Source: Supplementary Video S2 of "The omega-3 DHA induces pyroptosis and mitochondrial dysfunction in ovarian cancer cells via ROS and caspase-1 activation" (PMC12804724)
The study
The authors treat cultured A2780 human ovarian carcinoma cells with docosahexaenoic acid (DHA) and examine viability, membrane integrity, oxidative status and mitochondrial function.

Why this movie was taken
It belongs to a set of three videos (S1 to S3) that accompany the microscopy of membrane integrity. Cells were left 12 h to attach in a 48-well plate, then given propidium iodide (6 µg/mL) in the medium and imaged in a CELLCYTE X live-cell imager from immediately after treatment. Grey is the transmitted-light image of the cells. Red is propidium iodide, a dye that does not cross an intact cell membrane. The conditions named are DHA at 50 and 100 µM, with unstimulated cells as the usual control; the caption does not say which condition this file shows (50 µM is likely from the file order, but unsure). Single panel. The printed clock runs from 00:00 to 24:00, read as hours; the methods list images every 4 h, but the file seems to hold more time points. Scale bar 100 µm. A red tint over part of the background is not explained.

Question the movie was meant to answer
Does propidium iodide staining of the cells change over 24 h, and if so when and in which cells?

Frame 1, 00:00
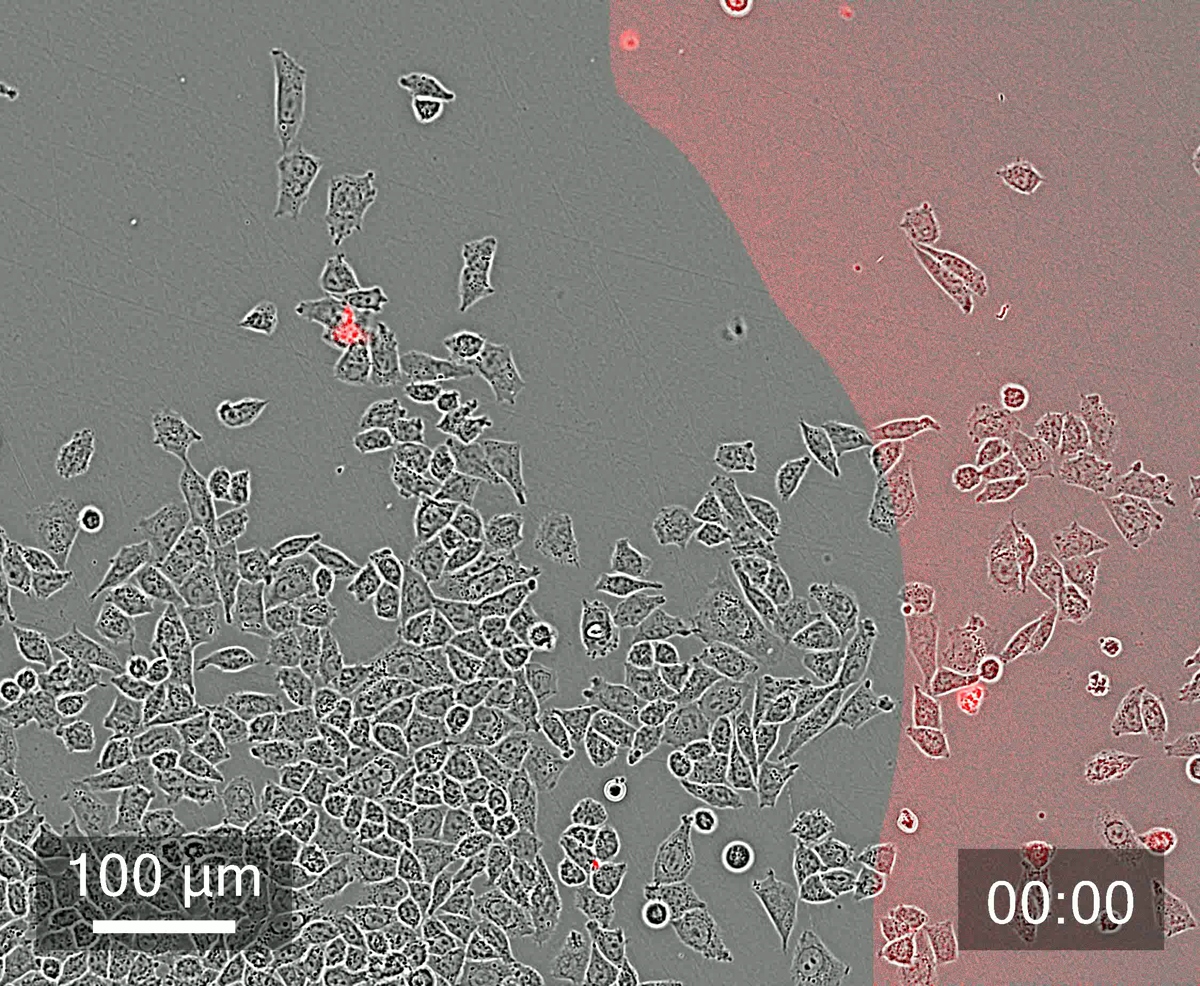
A2780 ovarian carcinoma cells keep propidium iodide (PI) out as long as their plasma membrane is an intact barrier. If that barrier fails, PI enters, binds nucleic acids and becomes much brighter, so it reports permeabilization but not which death pathway caused it. In other work, cells take up DHA and build it into their phospholipids; its six double bonds make it prone to peroxidation, which can damage membranes and mitochondria when antioxidant defences are overwhelmed. The experiment asks whether and when that barrier fails, though the dose in this file is uncertain and an untreated control is possible.

At the start the population looks largely healthy. Most cells are flattened and polygonal or spindle-shaped, holding the substrate after their 12 h of attachment, packed into a near-continuous sheet in the dense region and loosely grouped toward its margins. Scattered round, refractile cells may be entering mitosis, poorly attached or dying; a few shrunken, lobed bodies suggest earlier death. Strong, localized PI marks only a few sites, including a patch within a small outlying cluster and a body beside sparse cells, probably background death or debris. The broad sharp-edged tint cuts across single cells and covers empty substrate, so it does not indicate uptake.

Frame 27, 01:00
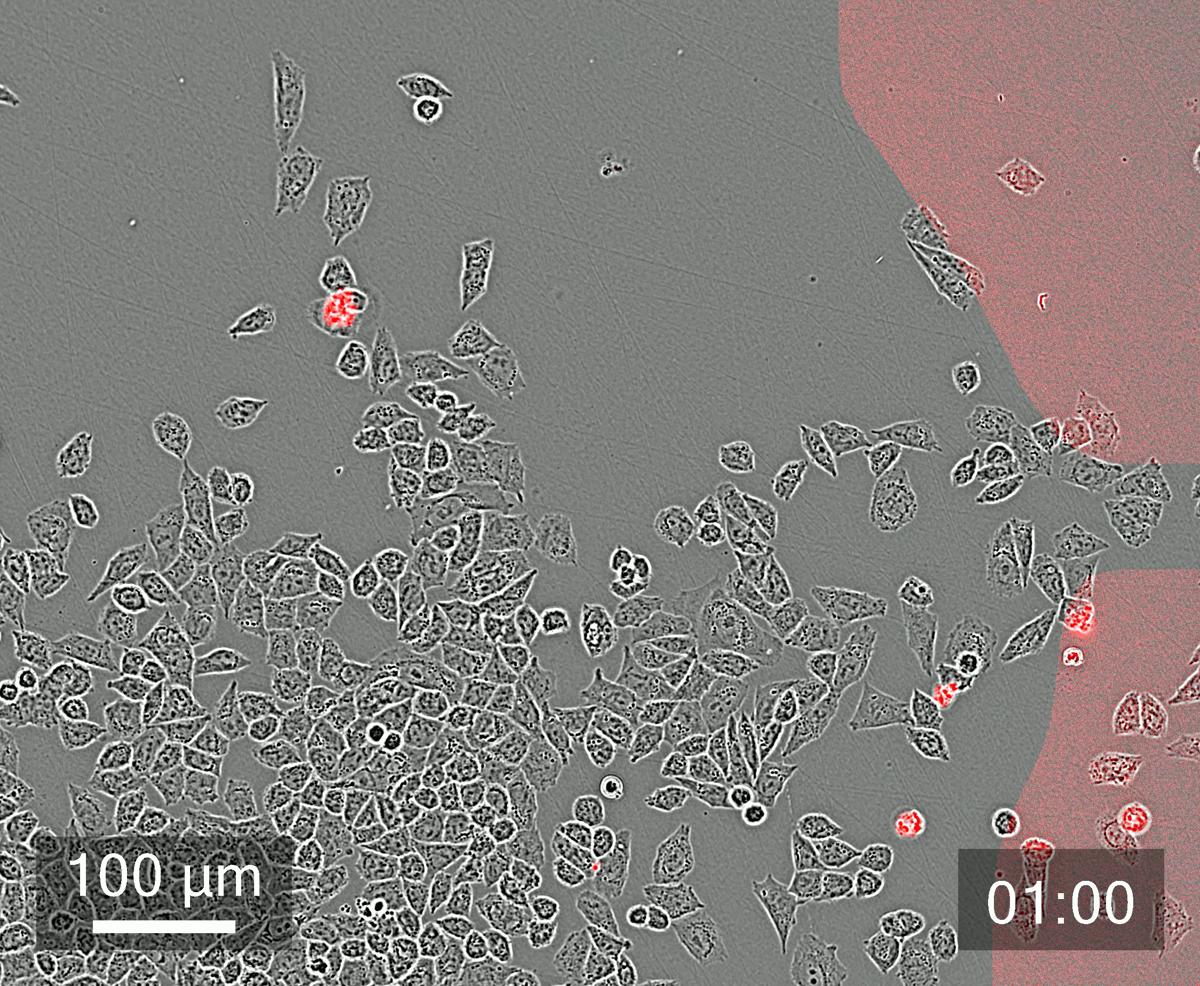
Nearly all the A2780 cells still exclude PI after an hour, so there is no population-wide membrane rupture. Attached cells remain spread, and several isolated ones have smoother, less knobbly edges, perhaps as their cortex settles after handling.

Barrier failure is confined to scattered individuals. A small rounded body beside the sparse cells at the sheet's lower margin now carries strong PI, as does a body at the edge of a small group further out. The second could be a dying cell or stained debris that drifted in. In the outlying cluster, the earlier PI patch now sits compactly over a rounded mass. So few early events fit background death; the probable untreated companion (video S1) starts with at least as many, so they give no reason to invoke DHA.

Some cells are probably still dividing: near the lower margin, a round cell has been replaced by a close pair resembling new daughters. At the sheet's upper edge, two spread cells have become a tight cluster of refractile spheres without PI, which could be divisions or early blebbing. Other round cells moved or disappeared, suggesting loose attachment. The broad tint has shifted independently of the cells, supporting its exclusion as uptake.

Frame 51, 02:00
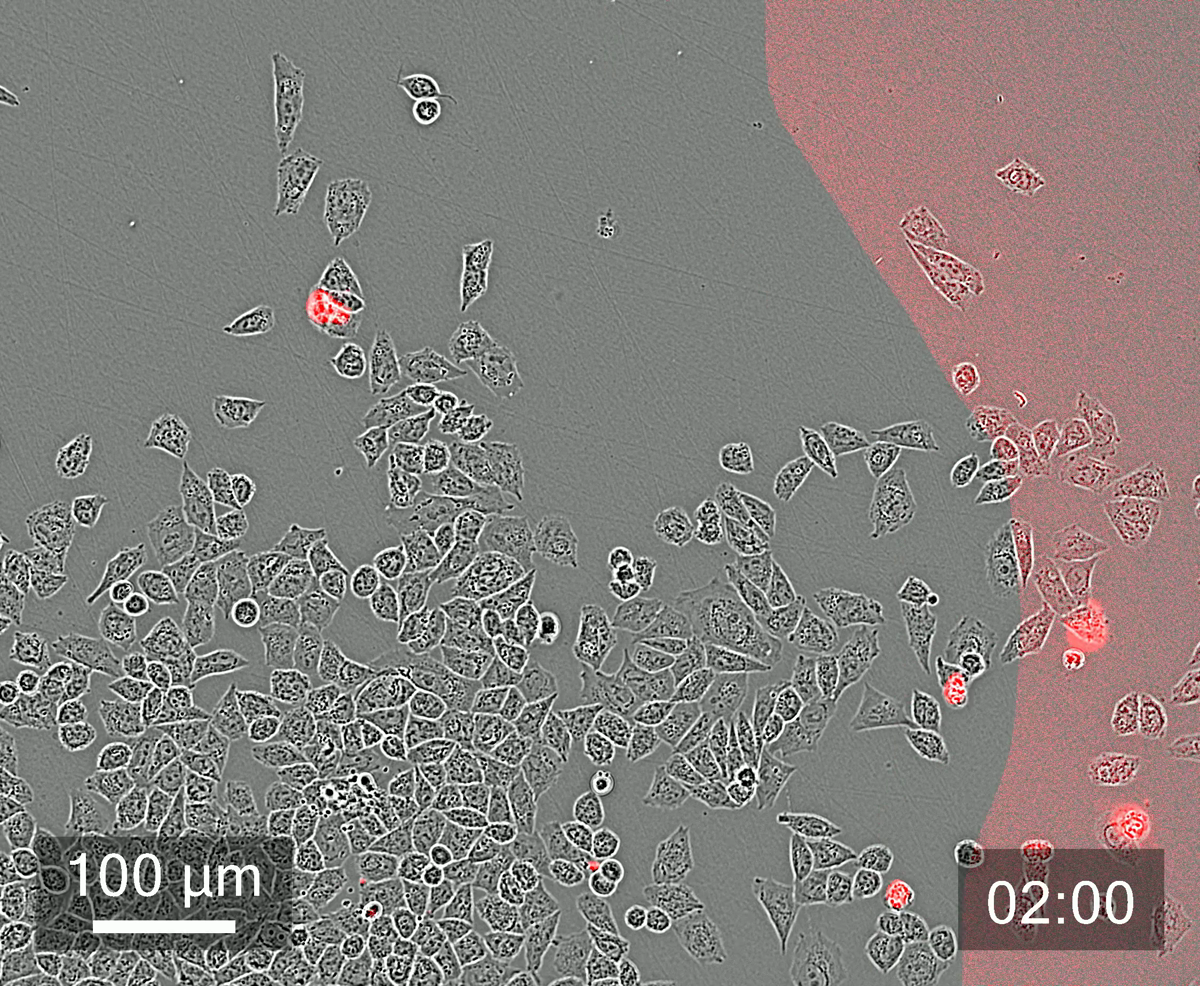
Barrier failure is still limited to scattered individuals at 2 h. Most A2780 cells remain spread and exclude PI, so neither their membranes nor their adhesion has collapsed across the population.

The dead or dying minority is changing. At the edge of the small group to the side, PI has spread from a compact patch into a blurred halo about one and a half times larger, lying over a cell that stays spread; this fits a swelling corpse or stained debris resting above it. The PI-positive body near the sheet's lower margin has shifted by about 50 µm toward neighbouring cells while its shape is largely kept, so it is probably a loose dead cell carried by the medium.

Within the dense sheet, a knot of small refractile beads has appeared without strong PI. This may be a cell blebbing or fragmenting while its membrane still holds, as in early apoptosis, though settled debris is possible. Just below, a small body shows faint PI, perhaps beginning to leak. Elsewhere at the margin, a rounded cell has become a close pair like new daughters, so division probably continues.

The tint now crosses more intact, spread cells and bare substrate alike, so their apparent reddening is not uptake.

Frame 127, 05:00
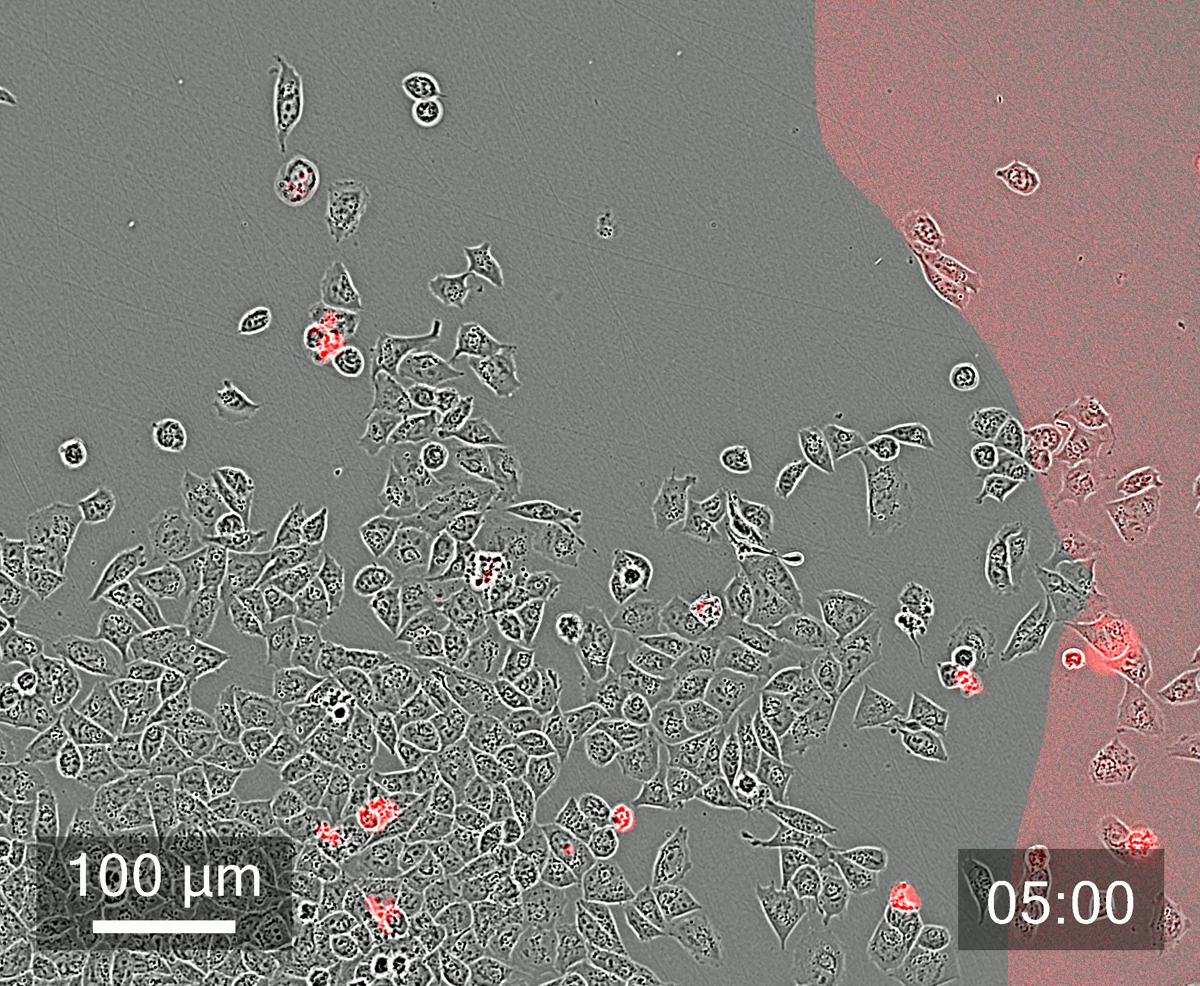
Individual A2780 cells are now dying in sequence, blebbing first and losing their membrane barrier later. The beaded knot in the dense sheet, PI-free at 2 h, takes up strong PI by 3 h, making settled debris less likely, and the faintly stained body below it brightens. Two more large, spread cells in the upper sheet break into refractile beads around 3 to 4 h, yet PI appears inside them only by 5 h. By 5 h a tailed cell beyond the sheet and another cell within it have also broken into beads, both still PI-free. This order fits apoptosis followed by secondary permeabilization, though PI cannot identify the pathway.

Adhesion is also weakening in places: several isolated cells pull in and round up, probably through cortical contraction or loss of substrate contacts. One outlying cell rounds by 5 h with small internal PI patches, so it may be starting to leak. Other cells still spread: the rounded, daughter-like pairs seen earlier have flattened onto the substrate.

Most cells remain spread and PI-negative, including some the retreating tint has uncovered. Deaths are becoming more frequent, but the cause is not yet clear.

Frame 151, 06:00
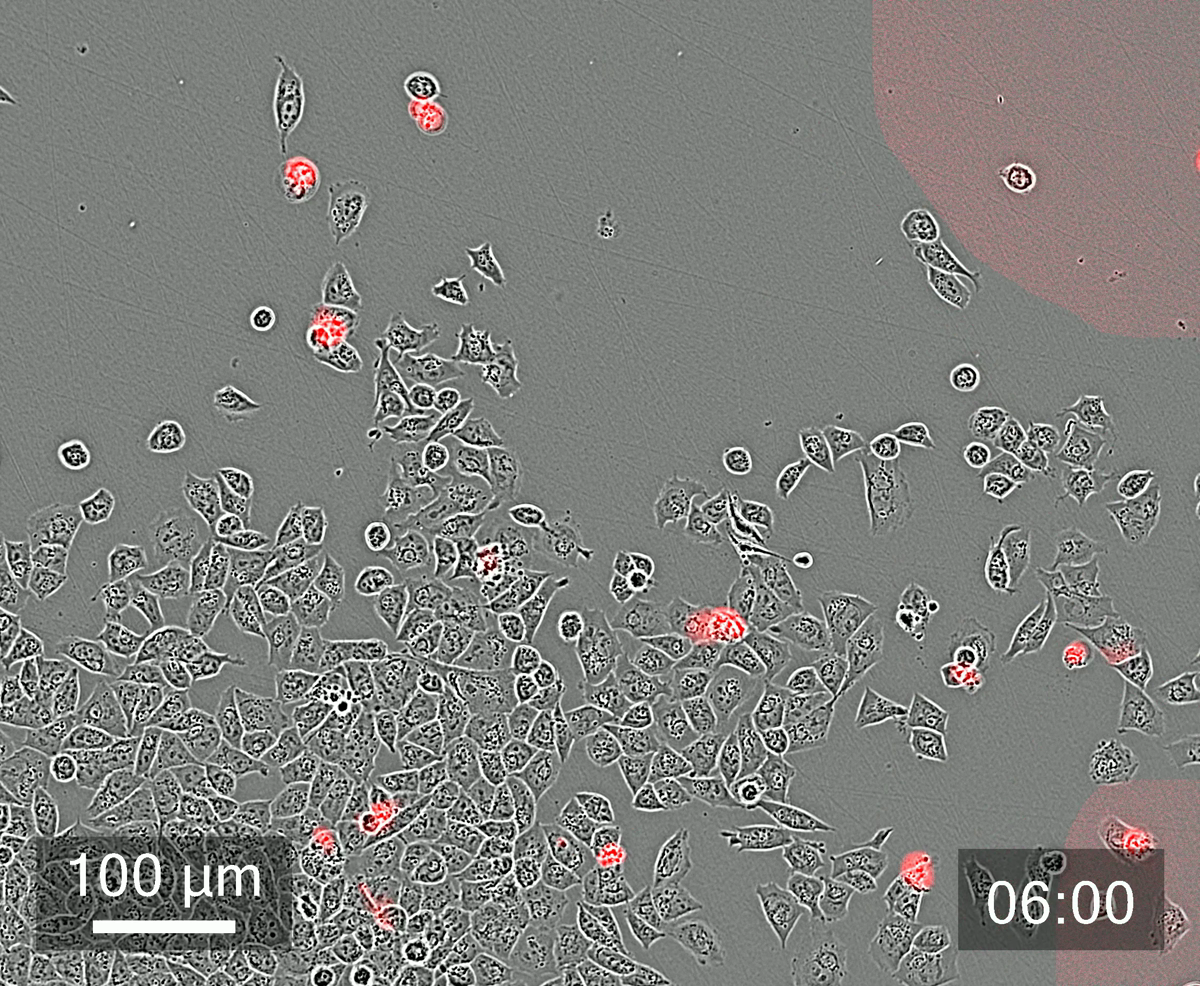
More A2780 cells are losing their membrane barrier, and some had rounded up first. The outlying round cell with small PI patches at 5 h now stains strongly, confirming that it was leaking. One of a nearby round pair goes from PI-negative to bright within the hour while its partner still excludes the dye, so failure is abrupt and cell by cell. One blebbed cell in the upper sheet changes from beads with internal PI to a broad, swollen-looking, PI-filled mass, consistent with secondary necrosis.

Other blebbed cells are not leaking yet. The tailed cell beyond the sheet, beaded since 5 h, loses its tail, and the cluster of refractile spheres at the sheet's upper edge, present since 1 h, persists; neither stains with PI. Two more isolated cells round up, and several at the upper margin pull in to spiky outlines, suggesting contraction against remaining adhesions.

PI over a spread group to the side has faded while those cells stay intact, so it probably came largely from a dead body or debris above them. Most cells, including those newly free of the tint, still exclude PI.

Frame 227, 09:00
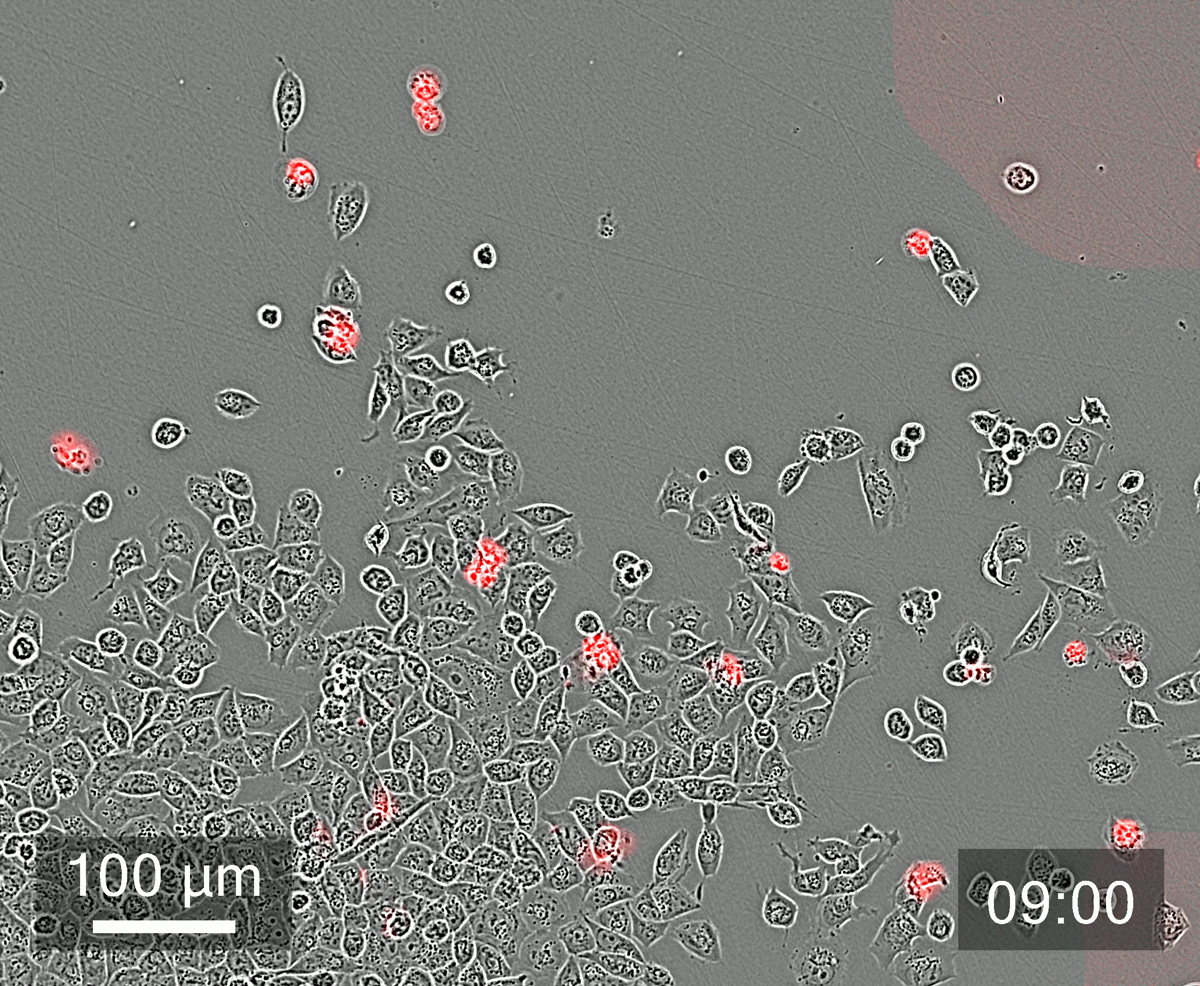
A2780 cells go on losing their membrane barrier one at a time, now by more than one visible route. Rounded cells fail abruptly: the isolated one beside the sheet fills with PI by 7 h, the top of a small trio by 8 h, and the last member of the outlying pair by 9 h, at least 2 h after its partner. A beaded cell in the upper sheet fails more gradually, holding a small PI patch from 5 h and filling throughout only by 8 h. A large granular cell in the sheet is still spread and PI-negative at 8 h yet is a bright, disrupted mass at 9 h, so rounding is not required.

The beaded cell beyond the sheet and the cluster of spheres at its edge still exclude PI, about 4 h and 8 h after they formed, so blebbing can long precede leakage, as in apoptosis. The swollen mass seen at 6 h has moved and compacted, with intact cells where it lay, suggesting a loosened corpse.

More cells at the margins contract into spheres or thin, spiky remnants without PI, so shape change currently outpaces permeabilization. Most of the sheet still keeps PI out.

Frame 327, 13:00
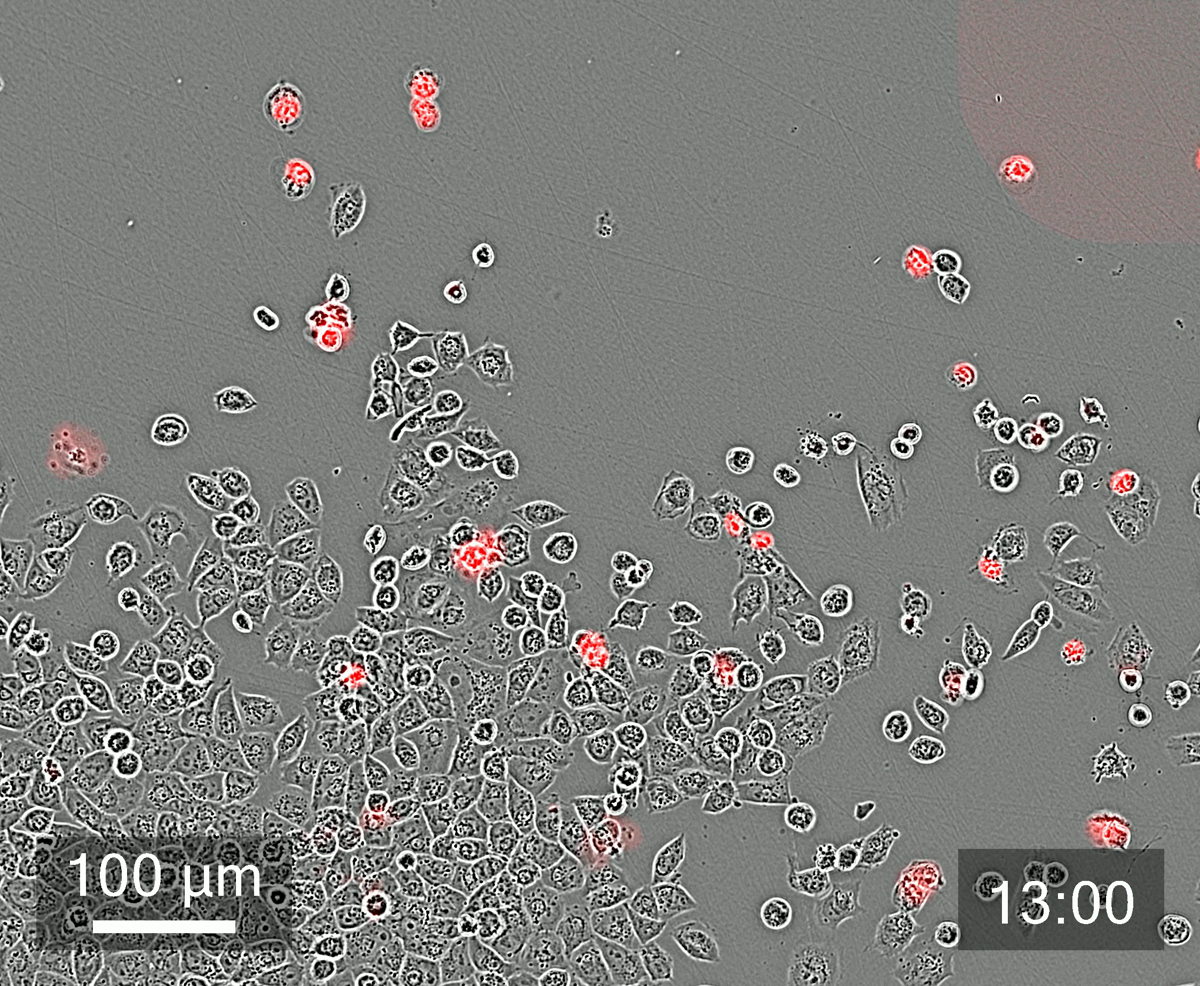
Membrane failure now reaches several of the A2780 cells that had contracted earlier, although rounding still spreads faster than staining. The tailed spindle cell beyond the sheet rounds up by 12 h while excluding PI, then stains by 13 h. Two isolated spheres had already been round by 9 h, but one admits PI only by 12 h and the other by 13 h, so the delay after rounding varies. Shrivelled remnants at the margins also stain, by 10 and 11 h. A beaded mass inside the sheet, present since 5 h, collapses into a compact PI-positive body by 12 h, about 7 h after it formed.

The beaded cell beyond the sheet and the cluster of spheres at its edge still lack PI; they may be intact apoptotic bodies or fragments with little nucleic acid. One outlying corpse dims and spreads, probably as its nucleic acids degrade or disperse, so PI can undercount older deaths.

Rounding now extends into the sheet's looser upper and side regions, perhaps through weakening adhesion. Its dense core remains mostly spread and PI-negative, possibly supported by neighbours.

